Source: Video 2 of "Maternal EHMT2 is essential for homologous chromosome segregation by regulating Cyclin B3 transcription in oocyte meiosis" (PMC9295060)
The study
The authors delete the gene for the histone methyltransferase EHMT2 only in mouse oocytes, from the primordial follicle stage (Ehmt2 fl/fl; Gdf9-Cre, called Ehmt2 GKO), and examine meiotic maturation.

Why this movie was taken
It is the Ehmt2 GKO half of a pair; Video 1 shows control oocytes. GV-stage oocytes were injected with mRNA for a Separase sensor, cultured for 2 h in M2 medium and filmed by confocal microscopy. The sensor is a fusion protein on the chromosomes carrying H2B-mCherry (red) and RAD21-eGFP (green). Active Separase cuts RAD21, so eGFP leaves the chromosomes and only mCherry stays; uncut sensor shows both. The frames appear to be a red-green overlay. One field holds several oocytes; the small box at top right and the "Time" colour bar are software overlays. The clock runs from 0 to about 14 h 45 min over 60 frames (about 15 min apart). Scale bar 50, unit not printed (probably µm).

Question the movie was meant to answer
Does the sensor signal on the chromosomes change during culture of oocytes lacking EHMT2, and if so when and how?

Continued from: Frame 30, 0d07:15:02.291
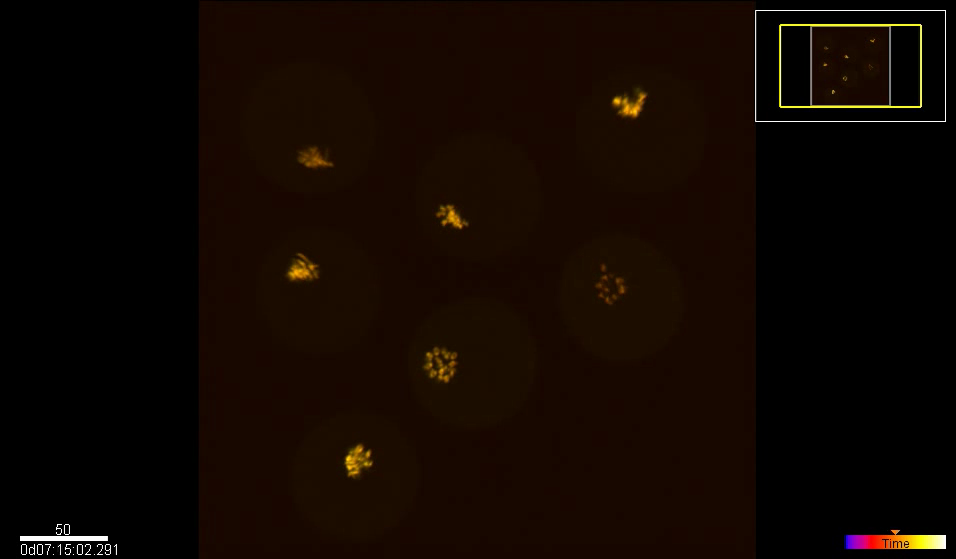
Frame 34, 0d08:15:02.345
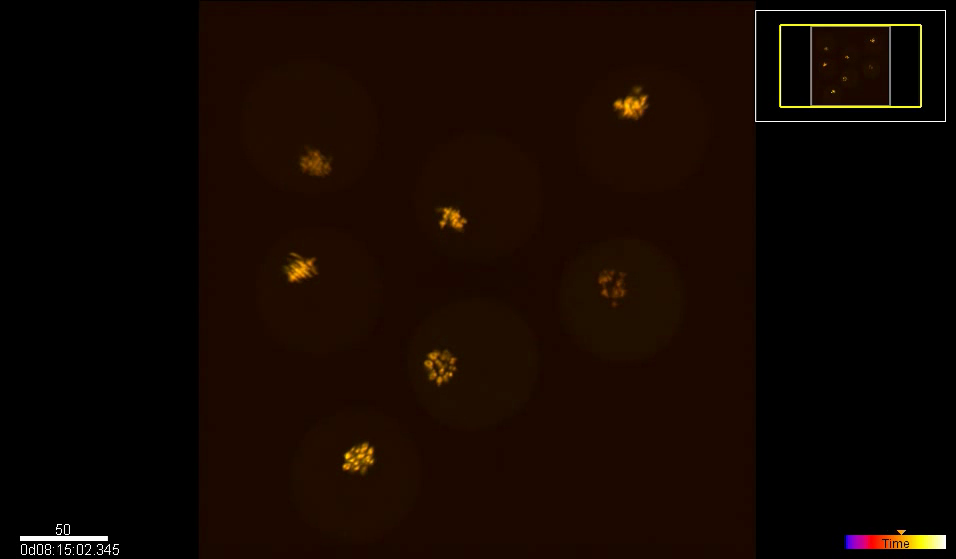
The oocytes remain in a prolonged prometaphase-like state, still rearranging bivalents without settling into metaphase or parting homologs. In the upper left oocyte, a narrow band rounds into a granular cluster, mostly in the last 15 minutes. A spindle turning toward end-on view could do this, as could loss of alignment. The rightmost oocyte's ring breaks into irregular groups, and the upper right one exchanges its cup for an uneven cluster with a body above it.

The leftmost oocyte is steadier: its stretched, parallel bivalents persist for the whole hour, which suggests sustained spindle tension resisted by intact cohesin. In the lower central rosette, several bodies resolve as small rings, as expected of bivalents still linked at crossovers. The lowest oocyte's bivalents separate into distinct bodies, not two homolog sets.

All seven sets retain eGFP. The lean toward mCherry at 8 h 15 min also affects the cell-free medium, so it does not indicate cleavage. Separase activity remains undetectable, now within the usual window for anaphase I.

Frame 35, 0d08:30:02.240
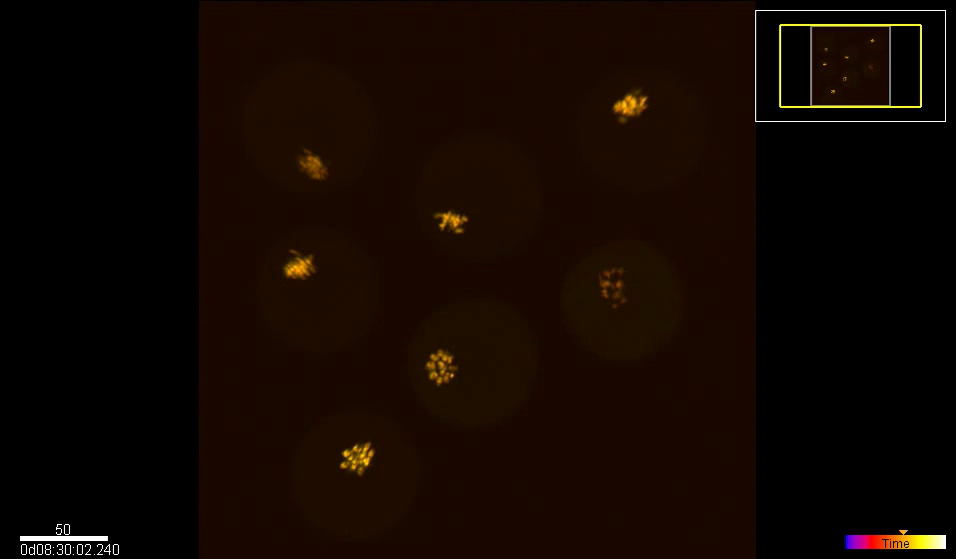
The oocytes remain in the same prometaphase-like state, with spindles still shifting and reshaping their bivalent groups. In the upper left oocyte, the cluster that had rounded up at 8 h 15 min narrows again into a slanting, elongated group. That rounding was therefore a brief fluctuation, more likely a spindle tilt than a lasting loss of alignment. The upper right oocyte draws in the body above its group, but a faint one now lies below it, so alignment is still incomplete. The central oocyte flattens its cluster, yet several bivalents still project from it.

The lower central oocyte spaces its bivalents more evenly, with bodies still inside the rosette, and the leftmost oocyte packs its set slightly tighter while one body still reaches outward. The rightmost set stays dim and broken into loose pieces, without forming two groups.

No homolog sets part. Chromosomal eGFP stays with mCherry in all seven oocytes, so Separase activity remains undetectable and arm cohesin is probably still intact.

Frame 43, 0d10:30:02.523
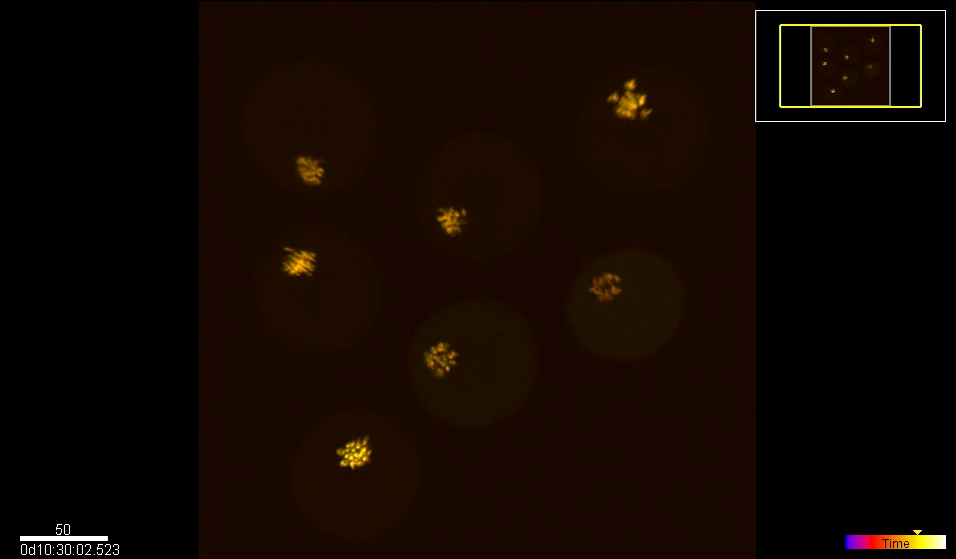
The oocytes now look delayed or arrested before anaphase I: at 10 h 30 min none has lastingly parted homologs or extruded a polar body, whereas seven of ten control oocytes in the paired Video 1 have cut their sensor by 10 h 15 min. The upper right oocyte loses alignment, with bivalents spreading out around its group, mostly after 9 h 45 min. The lower central rosette bulges to one side by 9 h 15 min, then regathers over the next hour. The leftmost oocyte keeps its parallel, stretched bivalents, so spindle tension probably persists against intact cohesin.

The rightmost oocyte briefly mimics anaphase. Around 9 h 15–30 min its pieces stand as two groups of nearly equal size, about 9 µm apart, but both keep their eGFP, they rejoin from 9 h 45 min, and a ring re-forms by 10 h 30 min. This was therefore probably a belt seen from an oblique side, or misaligned bivalents. Its cell also shrinks by roughly an eighth in diameter while cytoplasmic eGFP rises about 1.5-fold. The loss of volume would concentrate existing sensor by about that much, so no release by cleavage is needed.

Repeated misalignment would suit unstable attachments keeping the spindle checkpoint active, and so APC/C and Separase off, but neither is measured here. All seven sets keep eGFP.

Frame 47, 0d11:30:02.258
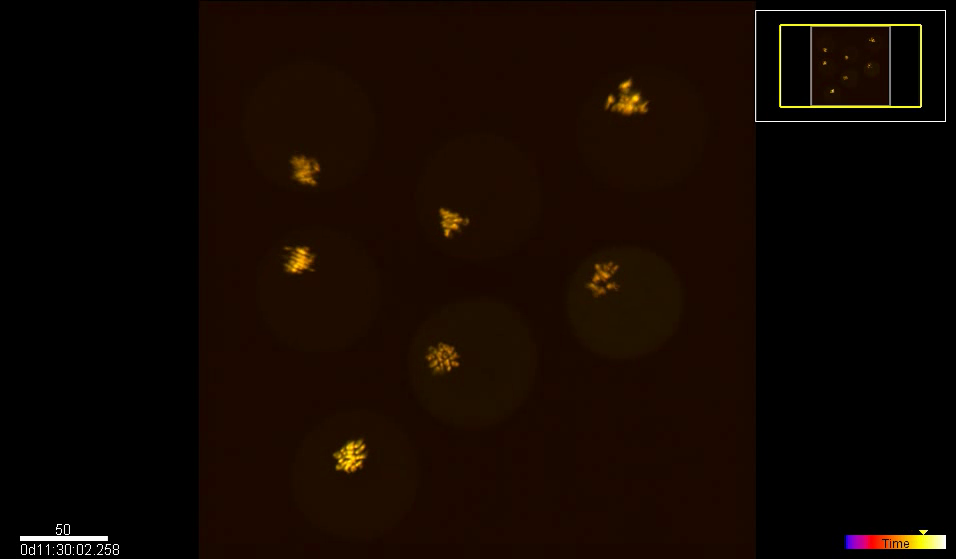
The oocytes still look delayed or arrested before anaphase I, with homologs joined and spindles reshaping their bivalents rather than dividing them. In the central oocyte, the rounded cluster gradually becomes a triangle with one bivalent projecting from it, clearest after 11 h, so alignment there is still incomplete. The rightmost oocyte's ring closes up by 11 h, then reopens into an elongated, gapped arrangement; its regathering at 10 h 30 min did not last. The upper right oocyte still has bivalents outside its main group.

The lower central oocyte packs its rosette more evenly, perhaps as bivalents enter the spindle, although tilt remains possible. The leftmost oocyte keeps its tight parallel array, so even a set that looks well aligned is not released into anaphase.

All seven sets keep chromosomal eGFP. In the rightmost oocyte, cytoplasmic eGFP stays raised without clearly increasing, which gives no support for ongoing release. Separase activity remains undetectable at 11 h 30 min, and no polar body is visible.

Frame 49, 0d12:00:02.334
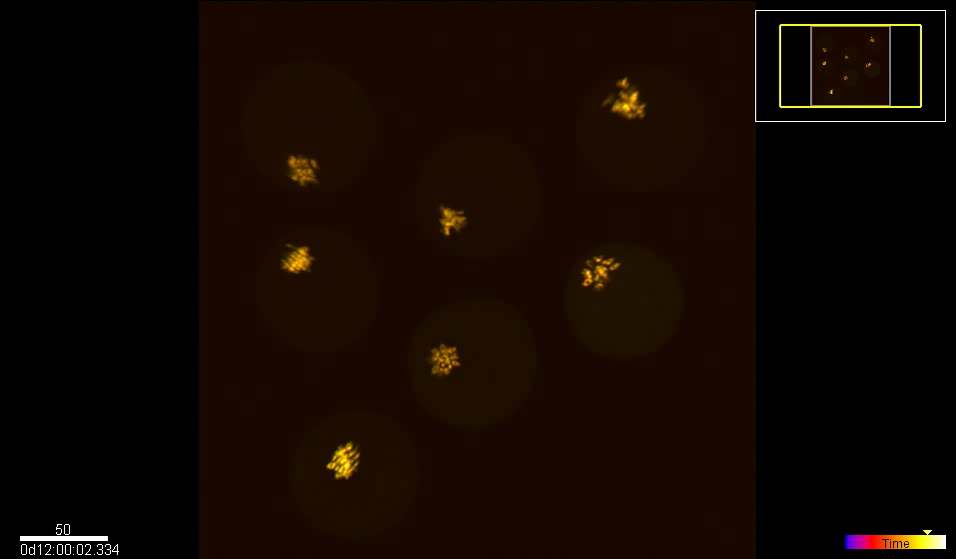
The oocytes still look delayed or arrested before anaphase I, moving bivalents without parting homologs. The central oocyte draws its projecting bivalent closer within 15 minutes, but its group stays jagged at 12 h, so it has not formed an even plate. The rightmost oocyte's gapped set spreads into distinct, scattered bodies and shifts slightly toward the cell edge. This probably reflects poor alignment on a moving spindle, and the two irregular groups seen there at 11 h 30 min were not parted homolog sets.

The lowest oocyte lines its bivalents up more clearly along one slant, as expected if spindle forces stretch them against intact cohesin, although rotation could contribute. The leftmost keeps its parallel array, and the upper right still has outlying bodies.

All seven sets retain eGFP with mCherry. The rightmost set even brightens, probably through focus, and keeps its eGFP, which argues against substantial cleavage there. Separase activity remains undetectable.

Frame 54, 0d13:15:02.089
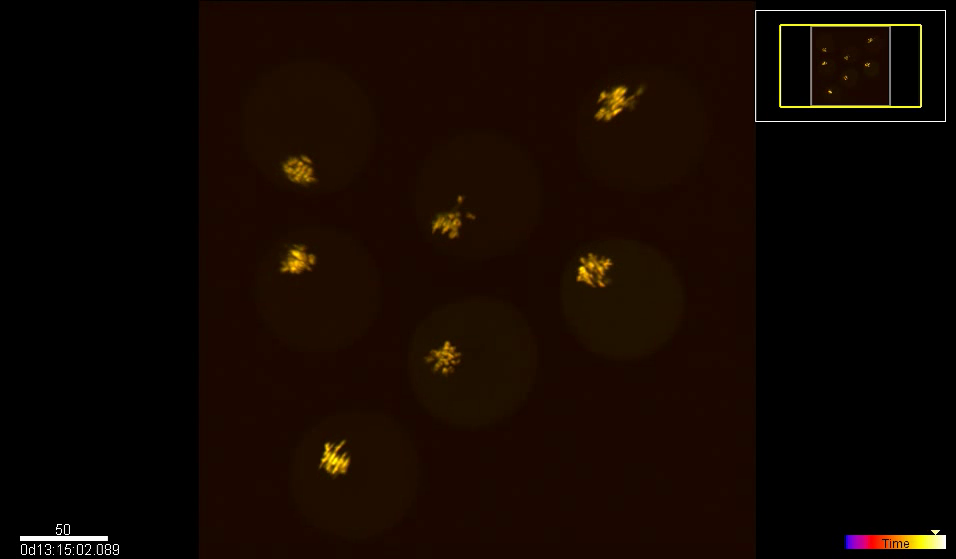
The oocytes still fail to enter anaphase I, and the central one now loses alignment. From about 12 h 30 min an arm of chromatin reaches out of its group, and by 13 h it has become two small bodies apart from the rest, so the bivalent drawn closer at 12 h did not mark lasting congression. They are probably bivalents, or the homologs of one prematurely separated bivalent, pulled by unbalanced attachments. Neither is anaphase, because the main group stays together.

The rightmost oocyte instead gathers its scattered bivalents into a compact, partly parallel cluster, while its cell swells back slightly. This supports reversible misalignment there rather than chromosome fragmentation or division. The upper right oocyte draws in one outlying body but extends another, and its group elongates along a slant. The lower central rosette and the leftmost array loosen, so even the steadier sets are not fixed.

All seven sets, including the two stray bodies, retain eGFP with mCherry. Separase activity remains undetectable at 13 h 15 min, and no polar body is visible.

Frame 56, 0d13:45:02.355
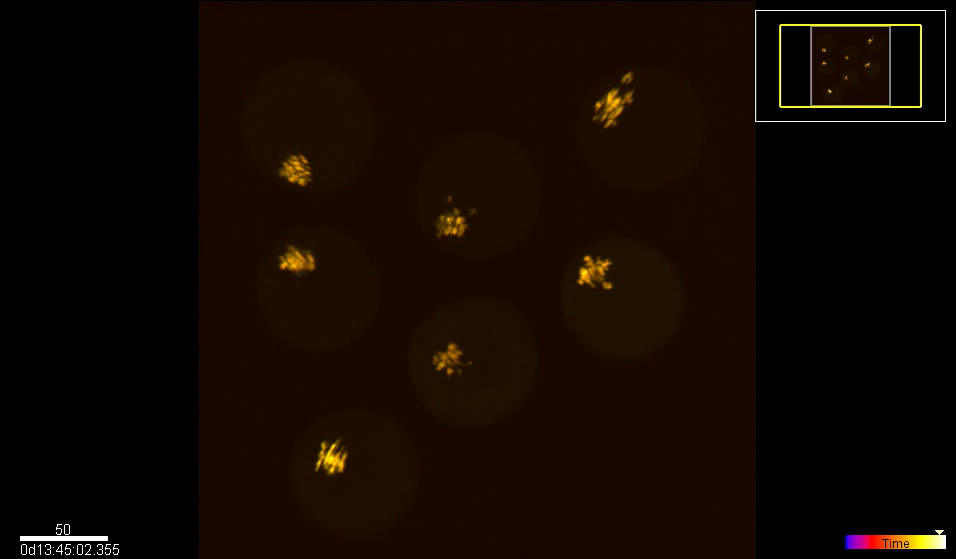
The oocytes remain delayed or arrested before anaphase I, with spindles regathering some bivalents while losing others. The lower central rosette, fairly even at 13 h 30 min, becomes lopsided and gapped by 13 h 45 min, with a small body now off to one side. In the upper right oocyte, the group stretches along its slant and a loop-shaped body stands detached at one end, with another body nearer the group. The loop carries about 6–7% of the set's mCherry, close to one bivalent in twenty, so a single misaligned bivalent, still closed by crossovers, is likelier than parted homologs.

The central oocyte draws its main group into short, roughly parallel bodies, yet its two strays stay out and dim, perhaps by leaving focus. The upper left oocyte instead resolves its set into about twenty evenly packed bodies, as a plate seen end-on would look. The leftmost set tightens again into a broad band, while the rightmost cluster reopens with a protruding body.

The lower central set looks dimmer and leans toward mCherry relative to the others, but it keeps eGFP, and its cytoplasm does not clearly gain any. With eGFP also retained on the other six sets, Separase activity remains undetectable, and no polar body is visible.

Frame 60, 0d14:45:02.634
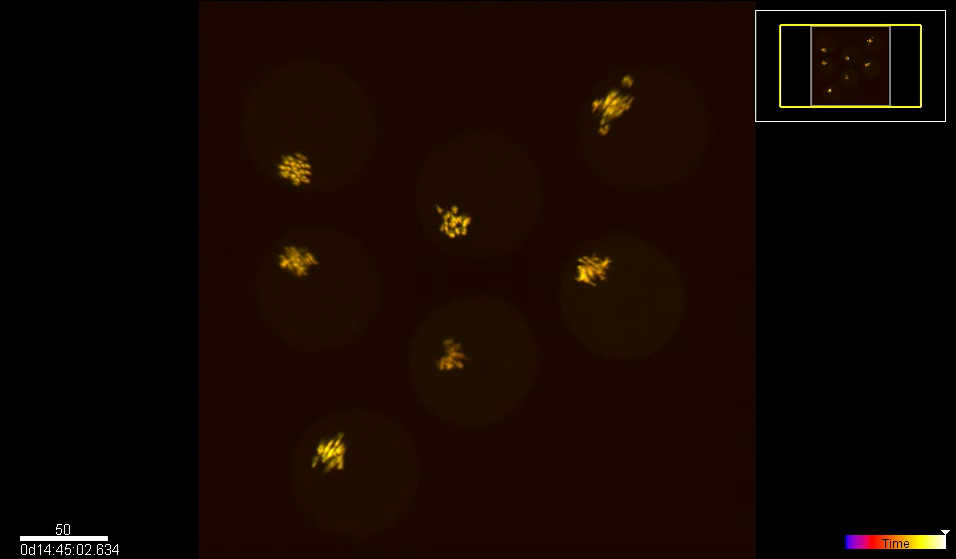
The oocytes end the movie still unable to enter anaphase I, with bivalents recaptured in some cells and still out of place in others. In the central oocyte, the two strays rejoin the group by 14 h 15 min, leaving a rosette with one projecting body at the end. Their return favours reversible misalignment over a homolog pair that came apart early. The rightmost oocyte draws its set into a parallel array of stretched bivalents, and the upper left keeps its even, end-on array. The upper right one keeps its stray loop and, from 14 h 30 min, extends a second loop at the opposite end, probably another bivalent still linked at crossovers.

The lower central set collapses into a dim, pronged clump whose eGFP share is 10–15% below its neighbours'. The rightmost set showed a similar lean while dim and lost it as it brightened, so depth or focus is likelier than cleavage.

In the paired control, eight of ten oocytes cut this sensor between 7 h 45 min and 11 h 30 min, mostly losing about four-fifths of chromosomal eGFP relative to mCherry within 15–30 minutes. Nothing like that occurs here: all seven sets keep eGFP to 14 h 45 min, so Separase is never detectably activated, consistent with sustained arrest. Persistent checkpoint signalling, or too little APC/C activity even after alignment, could cause it.

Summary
In meiosis I, a spindle biorients paired homologs (bivalents) while arm cohesin holds them together. Once the spindle checkpoint is satisfied, APC/C frees Separase to cut cohesin, and homologs part. Seven oocytes lacking EHMT2 began with condensed chromosomes, probably in prometaphase I. Over the first three hours several formed rosettes or hollow rings, probably belts around the young spindle seen end-on. By 6 h the lower central and rightmost rings had filled, the first lastingly, the second only briefly. Plate-like bands in the upper right and central oocytes at 6 h 45 min were lost by 7 h 15 min, as the upper left set narrowed into one. The leftmost oocyte held parallel, stretched bivalents for hours without dividing. Around 9 h 15–30 min the rightmost set stood as two groups, but both kept eGFP and they rejoined. Bivalents kept slipping out and being recaptured; the central oocyte lost two bodies by 13 h and regained them by 14 h 15 min. At 14 h 45 min no homolog sets had parted and no polar body was visible. This looks like arrest. Persistent checkpoint signalling could cause it, as could weak APC/C activation: mouse oocytes lacking cyclin B3 arrest at metaphase I because the APC/C inhibitor Emi2 accumulates [PMC11811201]. Neither was measured here.

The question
The sensor shows no detectable cleavage: eGFP stays with mCherry on all seven chromosome sets through 14 h 45 min. The 0, 2 h 30 min, 6 h, 10 h 30 min and 14 h 45 min frames show this. In the paired control (Video 1), eight of ten sets abruptly lose about four-fifths of their eGFP relative to mCherry between 7 h 45 min and 11 h 30 min, and polar bodies appear, so this assay does reveal cutting when EHMT2 is present. Here every set instead ends with relatively more eGFP than it started with. The lower central set gains least and ends dim, 10–15% below the others; this is far from a control-like cut, though weak activity cannot be excluded. eGFP was unreadable only at 1 h 45 min and present at 2 h. The limits are small numbers, one field each, two control oocytes that also stayed uncut, and display-scaled intensities.

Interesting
First, six of seven chromosome sets end nearer the cell edge, by about 17 µm in the rightmost oocyte (partly through shrinkage), 13–14 µm in the upper left and upper right, and 12 µm in the lowest, if the bar is in µm; the lower central set makes no net approach. Spindle migration may therefore proceed without anaphase. I am moderately confident, since depth is hidden. Three-dimensional tracking with labelled tubulin, with and without actin inhibition, would test it.

Second, alignment is repeatedly gained and lost, while the leftmost oocyte stays ordered yet undivided. Strays alone need not explain the arrest, because some control oocytes also had stray bivalents and cut the sensor later, at 10 h 15 min and 11 h 30 min. Unstable attachments could sustain the checkpoint, or APC/C activation could fail separately. MAD2 staining, cold-stable microtubules and securin–reporter imaging, plus MPS1 inhibition, would separate these.

Third, chromosomal signal shifts toward eGFP in all seven sets, by roughly 25–40%. Uncut control sets drift the same way, so this is probably continued sensor loading, mCherry bleaching or channel drift rather than an effect of losing EHMT2. The smaller gain in the lower central set accompanies dimming, as a similar lean did earlier in the rightmost set, so depth is likelier than early cleavage. Raw-channel ratios alongside a non-cleavable sensor would distinguish them.

